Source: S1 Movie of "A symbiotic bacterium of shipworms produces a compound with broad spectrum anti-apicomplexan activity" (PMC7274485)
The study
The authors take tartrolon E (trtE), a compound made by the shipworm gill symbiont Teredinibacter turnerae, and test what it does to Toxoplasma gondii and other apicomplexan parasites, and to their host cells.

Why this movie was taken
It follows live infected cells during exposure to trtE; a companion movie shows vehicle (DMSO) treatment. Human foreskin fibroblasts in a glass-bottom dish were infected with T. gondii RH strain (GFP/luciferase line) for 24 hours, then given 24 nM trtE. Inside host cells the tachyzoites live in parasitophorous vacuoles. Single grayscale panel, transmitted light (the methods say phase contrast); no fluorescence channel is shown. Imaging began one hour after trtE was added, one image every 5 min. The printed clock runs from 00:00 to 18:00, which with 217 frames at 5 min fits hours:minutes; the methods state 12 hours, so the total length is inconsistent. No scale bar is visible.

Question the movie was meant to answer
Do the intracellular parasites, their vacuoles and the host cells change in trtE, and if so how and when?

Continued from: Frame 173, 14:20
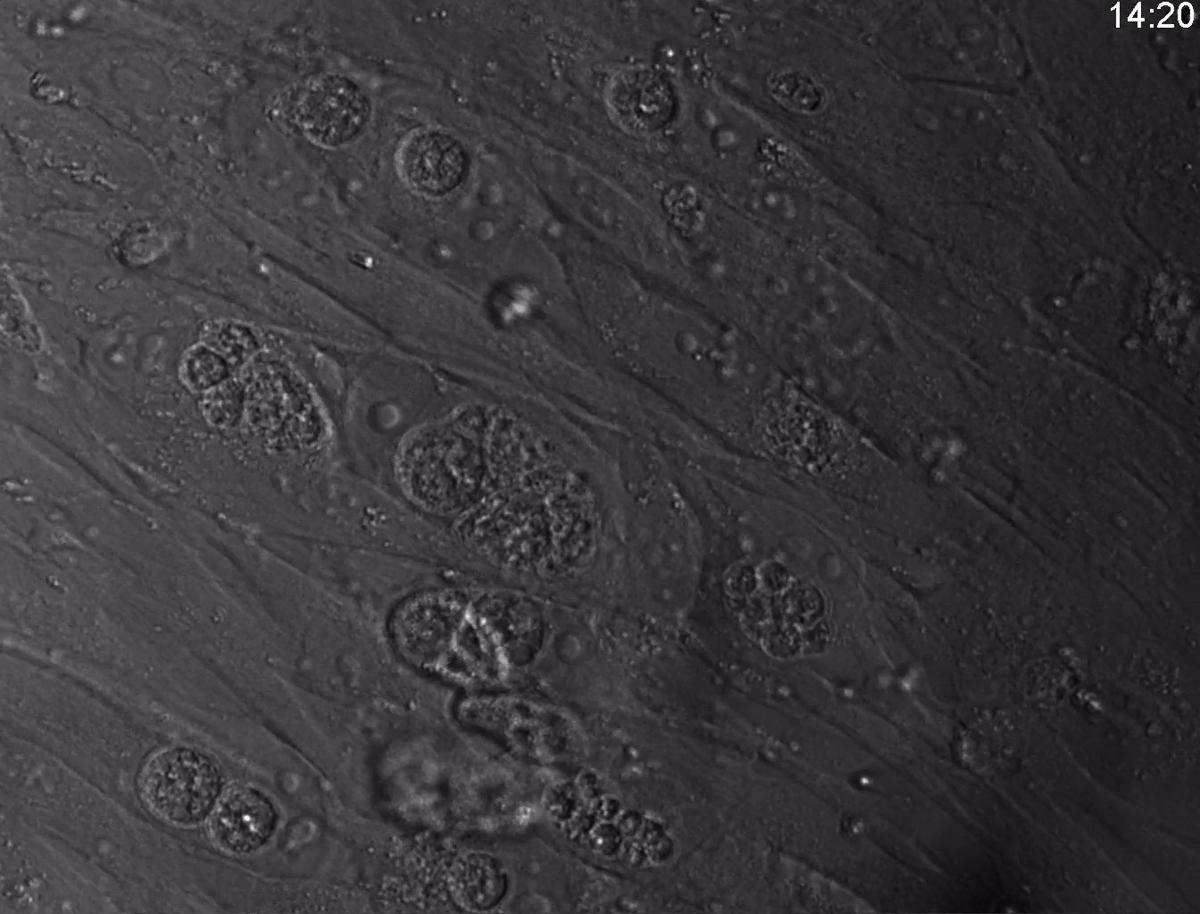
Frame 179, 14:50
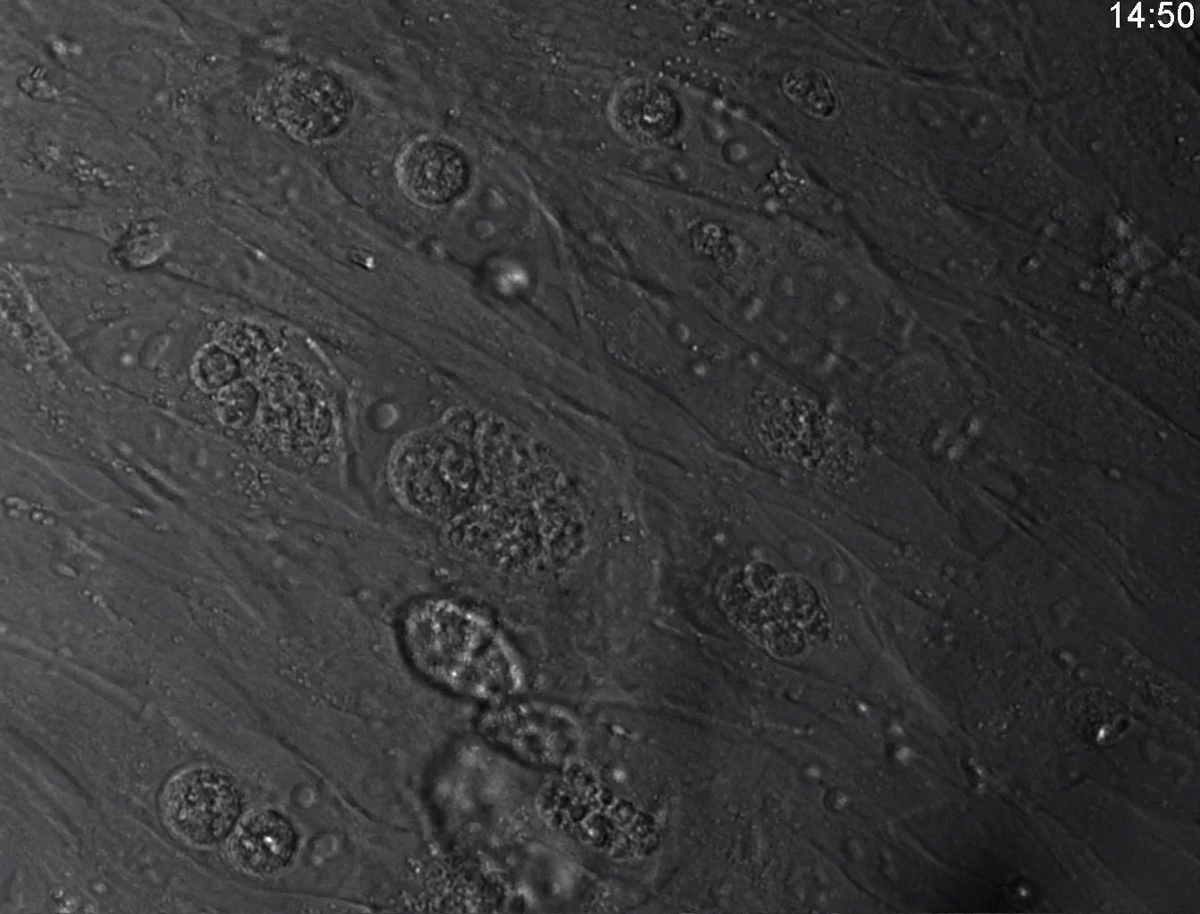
The host of the lower central brood is rounding up, packing its damaged parasites into one compact body. The right-hand compartment folds toward the seam from 14:25, is only a small lobe by 14:40 and is gone by 14:45, leaving a narrow oval with a continuous refractile rim. The nucleolus of the flat nucleus beside the brood, sharp at 14:20, fades at 14:35 and is lost by 14:45, as if the host drew in its nucleus when it let go of the dish, or condensed it. This supports real contraction rather than focus alone. The compartment probably collapsed or rotated behind its partner; rupture is possible, but no burst of material or crescents appears. A pinched neck still links the oval to the fragment below.

The early collapsed cell is separate: its raised body holds its place until 14:45, then swings toward the lower right within five minutes. That suggests a largely detached cell pivoting on a remaining attachment, not one respreading.

In the left-hand cell, small compartments stand out as rounded bodies while the large vacuole becomes coarser and less defined. The far-right vacuole stays without an outline. Around them, fibroblasts remain spread and keep shifting vacuoles, so damage remains greatest in parasites and heavily infected hosts.

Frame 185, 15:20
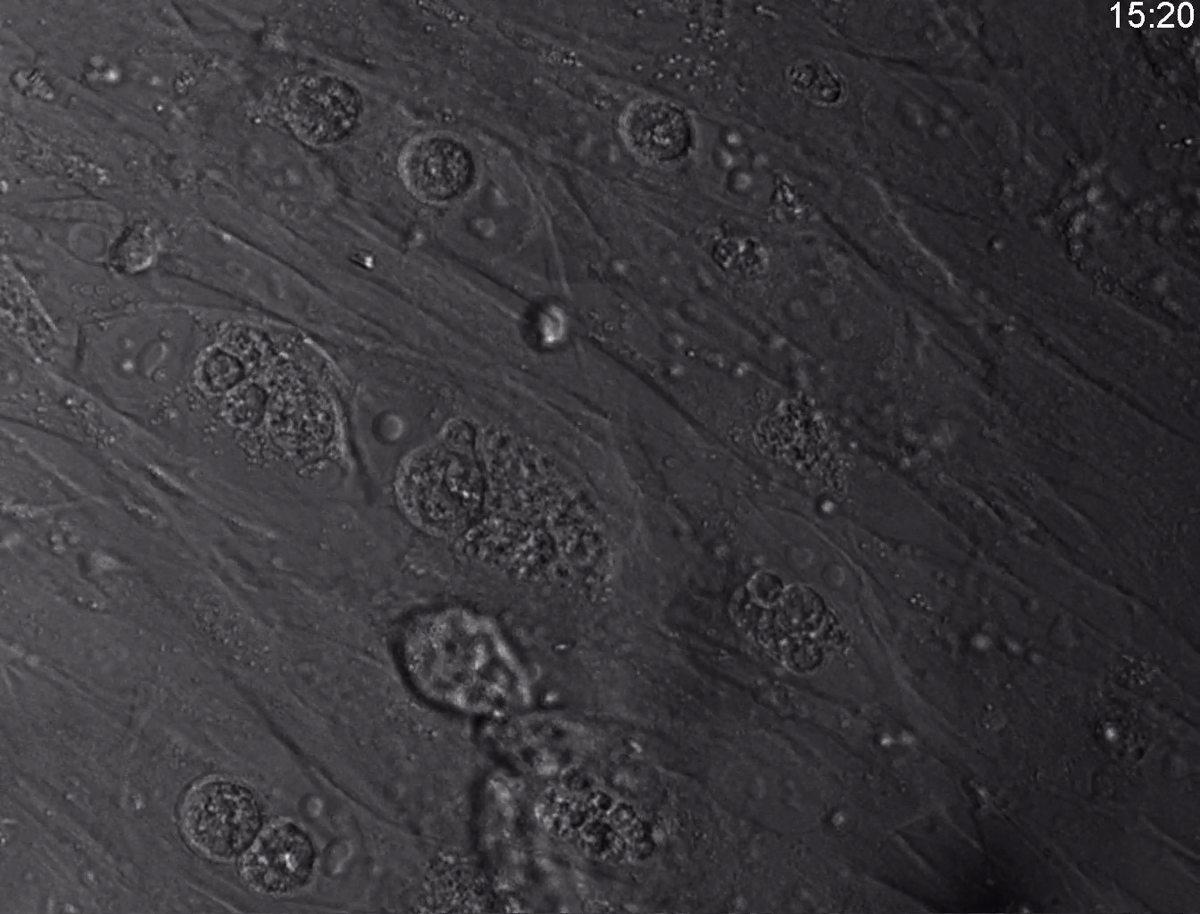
The parasites' packed remnant in the lower centre is now rounding and lifting off with what is left of its host. Its narrow oval broadens from 15:00, the internal seam becomes indistinct, and by 15:20 the body is blunt and blurred with a thick dark edge. Swelling of a dying cell would look similar. The narrowing has therefore partly reversed, but the cell does not respread. The fragment below loses its clear rim by about 15:05 and becomes diffuse granules; breakdown is plausible, though defocus contributes. Beside it, the raised body of the early collapsed cell shrinks to a narrow strip, probably by turning edge-on, without respreading.

In the upper central mass, one compartment keeps its boundary while its neighbour lengthens into a finer-grained mass with a ragged far margin. Spreading contents of a weakened vacuole fit this better than replication, as no rosettes or escaping crescents appear.

Fibroblasts elsewhere stay spread, and the paired vacuoles at the lower left are carried along intact, so host motility persists.

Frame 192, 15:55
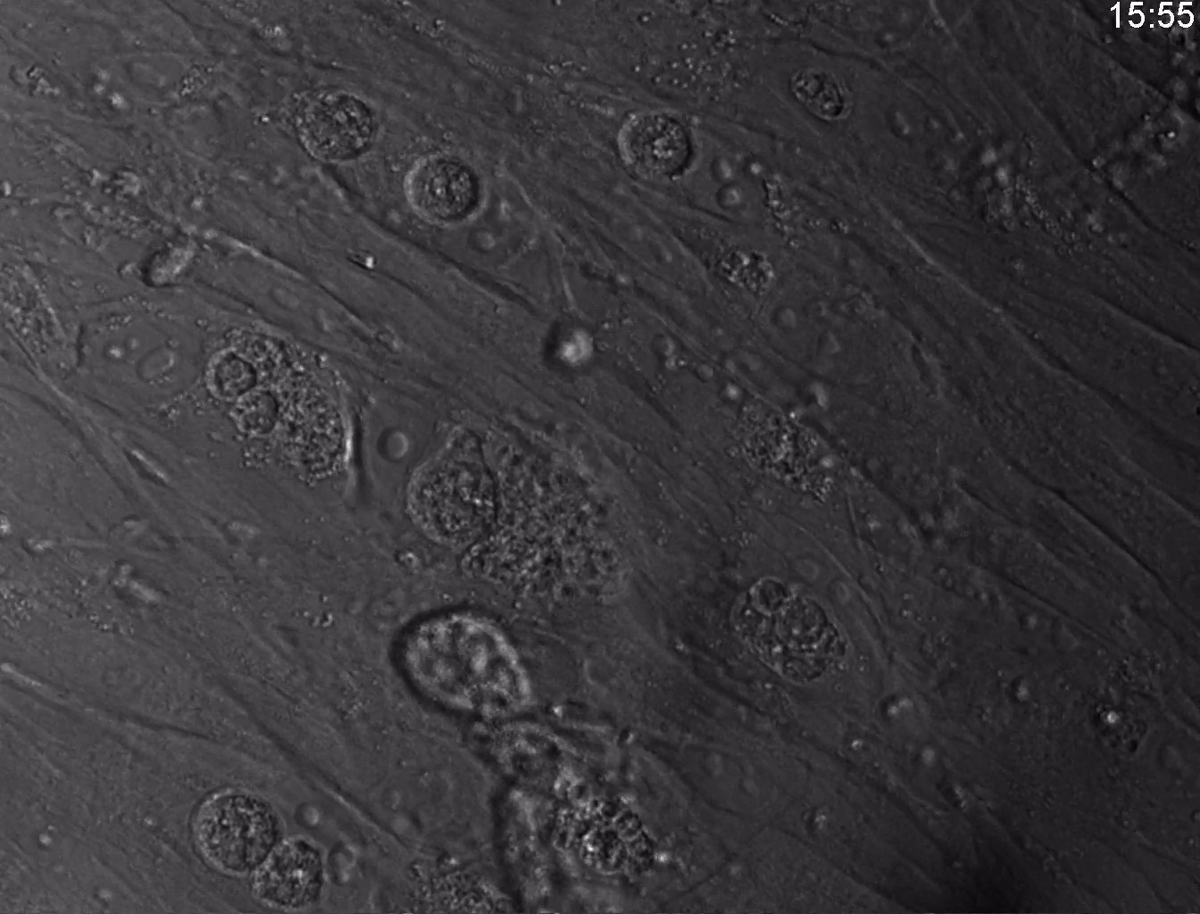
The largest parasite broods continue losing their boundaries without growing. In the upper central mass, one compartment keeps a distinct margin, while its neighbour becomes more diffuse from about 15:45 and its far edge turns ragged. This is probably a failing vacuole spreading its contents through the host cytoplasm, though defocus may exaggerate it; no crescents leave. The brood below the far-right vacuole instead draws its separate balls into a smoother oval, through packing, rotation or partial merging rather than division.

The lifted remnant settles into a smooth oval that neither bursts nor respreads, consistent with a dying, mostly detached cell. A rounded body reappears in the fragment below it, so its earlier loss was partly defocus.

Above the left-hand infected cell, a fibroblast edge thickens into a ridge by 15:40, then wrinkles and largely flattens by 15:55, another brief, reversible contraction. The left-hand cell's own border shortens into a dense refractile ridge beside its vacuole, so tension persists there. The single upper vacuoles stay round and constant in size.

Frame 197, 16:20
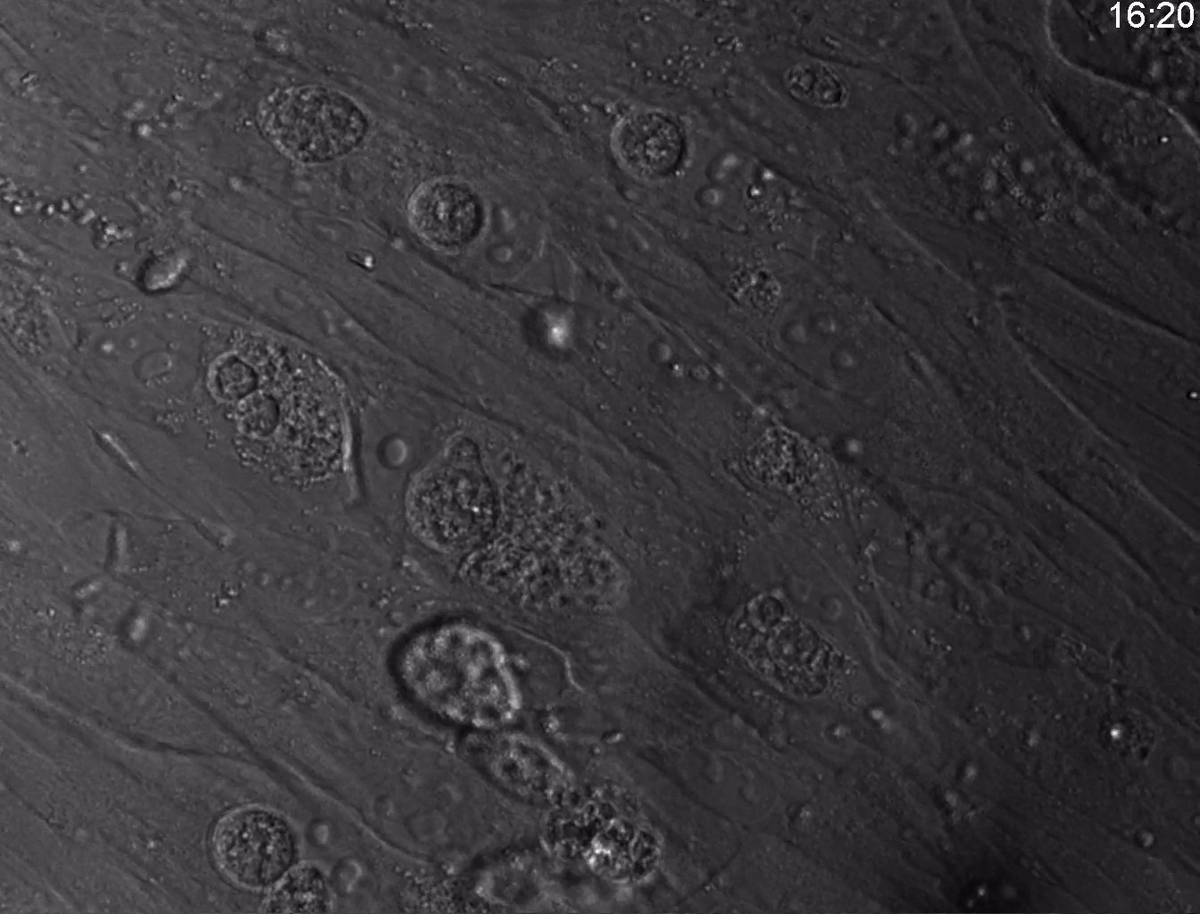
The upper-left vacuole deforms and its contents spread out, while some larger broods regain an edge. That vacuole goes from a circle at 15:55 to a broader, scalloped oval by 16:00 and stays that way. The abrupt change suggests a weakened vacuole flattening under host tension more than parasite replication, though swelling could contribute.

In the upper central mass, the diffuse compartment recovers a continuous, tapered margin by 16:20, and the large left-hand vacuole becomes smoother. My inference that the upper compartment was spilling into the host cytoplasm was therefore too strong; focus and host deformation explain much of it.

Beside the lifted oval remnant, a thin curved edge sharpens from 16:10. It could be a clear bleb from the dying cell or a neighbour's lamella. The fragment below resolves into a separate oval packet, and the raised strip of the early collapsed cell swings sideways between 16:15 and 16:20, supporting loose attachment. No crescents escape, and the surrounding fibroblasts stay spread.

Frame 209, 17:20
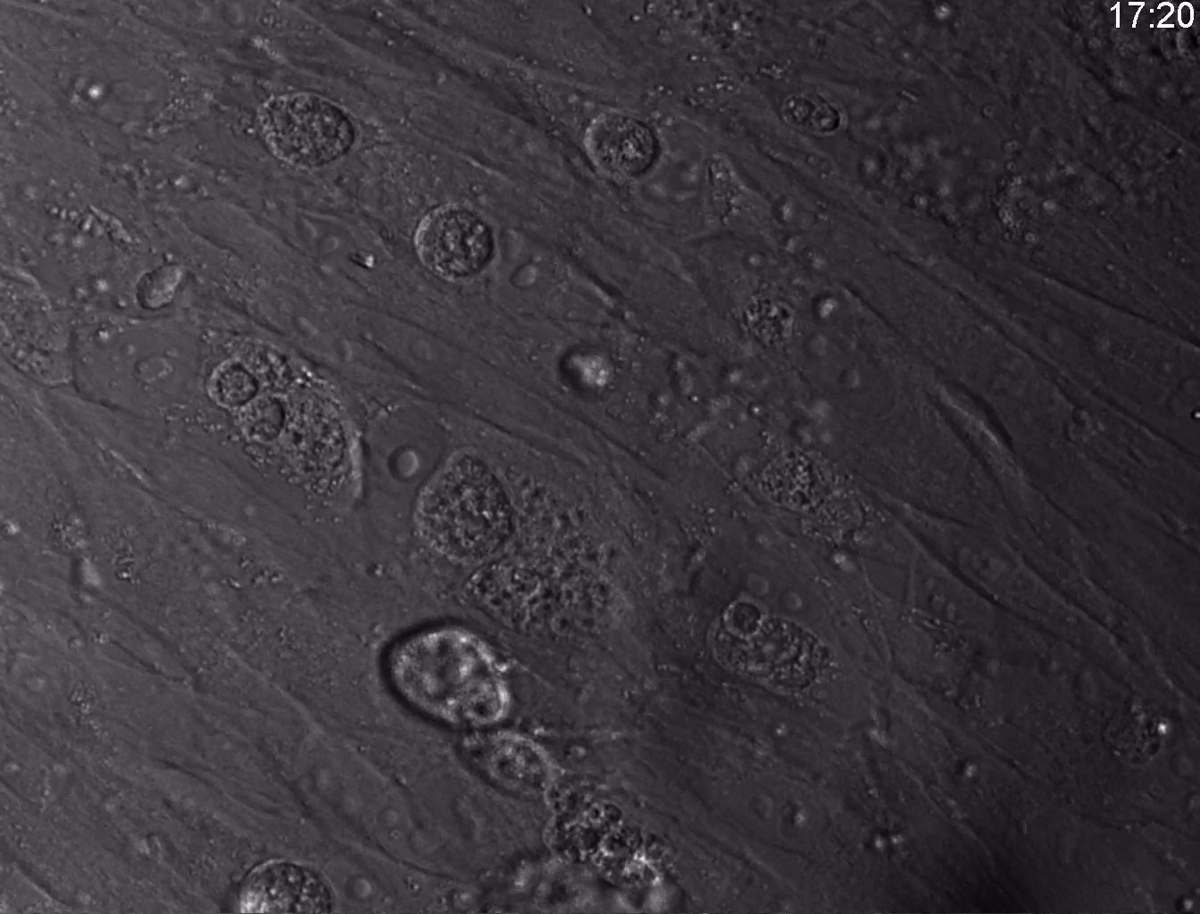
The parasites' broods keep remodelling inside their vacuoles without visible multiplication or escape. In the upper central mass, the small knob on the bounded compartment is absorbed into one teardrop outline by about 16:50. Two vacuoles may have merged, or a bulge of weakened membrane may have relaxed. Its neighbour loses its tapered margin again by 17:20 and becomes loose granules around a denser clump. Renewed spreading favours a failing vacuole, though my caution about focus stands. In the brood below the far-right vacuole, one smooth sphere becomes more distinct at its upper end, fitting a swollen parasite or fluid-filled space.

The lifted remnant's contents become coarser while its rim holds. The thin edge beside it fades by about 16:50 without swelling, so a neighbour's lamella is likelier than a bleb.

At the upper right, a smooth-edged gap folds at 16:40 and is largely covered by 17:00. Surviving fibroblasts therefore still spread, and they carry the lower-left vacuoles partly out of view.

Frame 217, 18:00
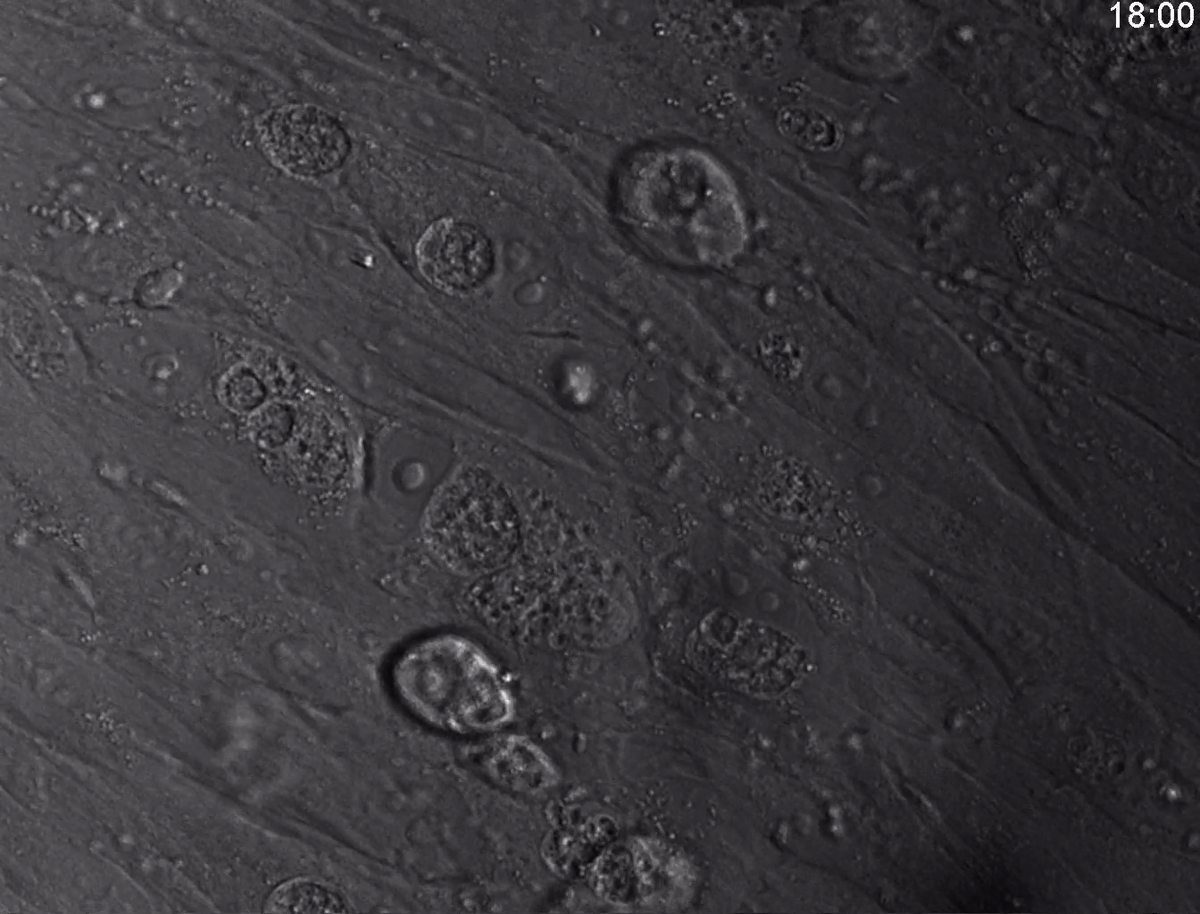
Host cells are rounding up around parasites that have not escaped. The fibroblast holding the right-hand single upper vacuole shows its margins at 17:35, pulls into an angular shape by 17:45, then rounds within ten minutes into a thick, refractile oval with its vacuole still inside. Another cell at the top edge rounds in parallel. An apparently uninfected fibroblast rounded just as fast when it divided earlier, so mitotic entry is a serious possibility here, and would mean that an infected host can still cycle. Delayed host death or reversible contraction would look the same so far, and the movie ends before a furrow or collapse decides it.

At the bottom, the blurred body of the early collapsed cell comes into better focus beside the brood as a rounded mass of granular material, still not respread. The loose compartment of the upper central mass regains a smooth far edge, so my renewed inference of spreading was again too strong. The far-right vacuole stays without an outline.

Over 18 hours on this clock, no brood clearly expands or releases parasites. In the companion vehicle movie, a brood of distinct crescents bursts at about 15:15 and leaves dozens loose on the sheet. The difference favours arrest and degeneration in trtE. Most fibroblasts remain spread, so damage is selective, though at least two heavily infected hosts were lost.

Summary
*T. gondii* tachyzoites normally divide inside parasitophorous vacuoles within living fibroblasts, then break out and invade neighbours. Here, one hour into trtE (00:00), compact granular broods already fill many hosts, and one small vacuole still shows a rosette. By 02:15 smooth round bodies enlarge in a large brood, and one heavily infected fibroblast has collapsed; it stays tethered as a raised body to 18:00 and never respreads. A vacuole carried by a migrating host loses its boundary between 05:10 and 06:10. From 05:40 other broods separate into rounded compartments, the vacuole at the bottom of the sheet half disperses from 09:30, and the far-right vacuole is ragged by 13:10 and without an outline by 14:50. The host of the lower central brood contracts around 09:15–10:45 and rounds up at 14:10–14:50 into a refractile oval that persists without bursting. Meanwhile a fibroblast with no visible vacuole rounds, divides and respreads (11:00–11:30), and most others keep migrating. After 17:35 an infected host rounds with its vacuole inside. Some fading boundaries return, so part of the apparent breakdown was focus or host deformation. No brood clearly expands, and no egress is seen.

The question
Yes for what changes and when; only partly for why. Broods lose their rosette or granular packing and become rounded compartments (00:00 against 09:50 and 13:10), and several vacuoles lose their boundaries (06:10, 10:00, 14:50). In the vehicle movie a brood keeps distinct crescents and bursts at about 15:15, leaving dozens of parasites in view; nothing like this happens in trtE over 18 clock hours, beyond two usual RH cycles, which favours arrest and degeneration. Most hosts stay spread and motile, and one completes mitosis about twelve hours into the drug. The two hosts clearly lost were heavily infected (02:15, 14:50). Damage is therefore stronger in parasites, but the cause of host failure is unresolved. With one field per treatment, different starting broods, no pre-drug frame and no viability marker, the movies cannot prove parasite death or assign every change to trtE.

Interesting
1. Parasites do not visibly leave failing hosts (02:15, 14:50). In other work, potassium inside the host cell suppresses tachyzoite motility (PMC4223073), so a leaking host should favour exit; these parasites may already be unable to respond. Confidence is fairly good that they did not escape, because parasites freed in the vehicle movie stay visible for more than two hours; whether these hosts leaked is unknown. Test: challenge treated cultures with a calcium ionophore at successive times, using a parasite calcium reporter and GFP.

2. Small vacuoles become smooth and round without clear growth (09:50, 13:10), while large broods fragment and single smooth spheres vanish within five minutes (08:45–08:50). Osmotic loading or loss of internal parasite order could explain both. The rounding is clear; the cause is a guess. Test: label vacuole membrane (GRA7) and parasite surface (SAG1), image in three dimensions, and vary medium potassium and osmolarity.

3. A host divides in trtE (11:00–11:30), and an infected one rounds on a similar time course at the end (18:00). The first is clear; whether the second is mitosis, reversible contraction or delayed death is open because the movie ends. If infected hosts can also divide, the drug spares the host cell cycle even around damaged parasites. Test: image longer with DNA, caspase and membrane-integrity reporters, comparing uninfected treated and infected vehicle cells.

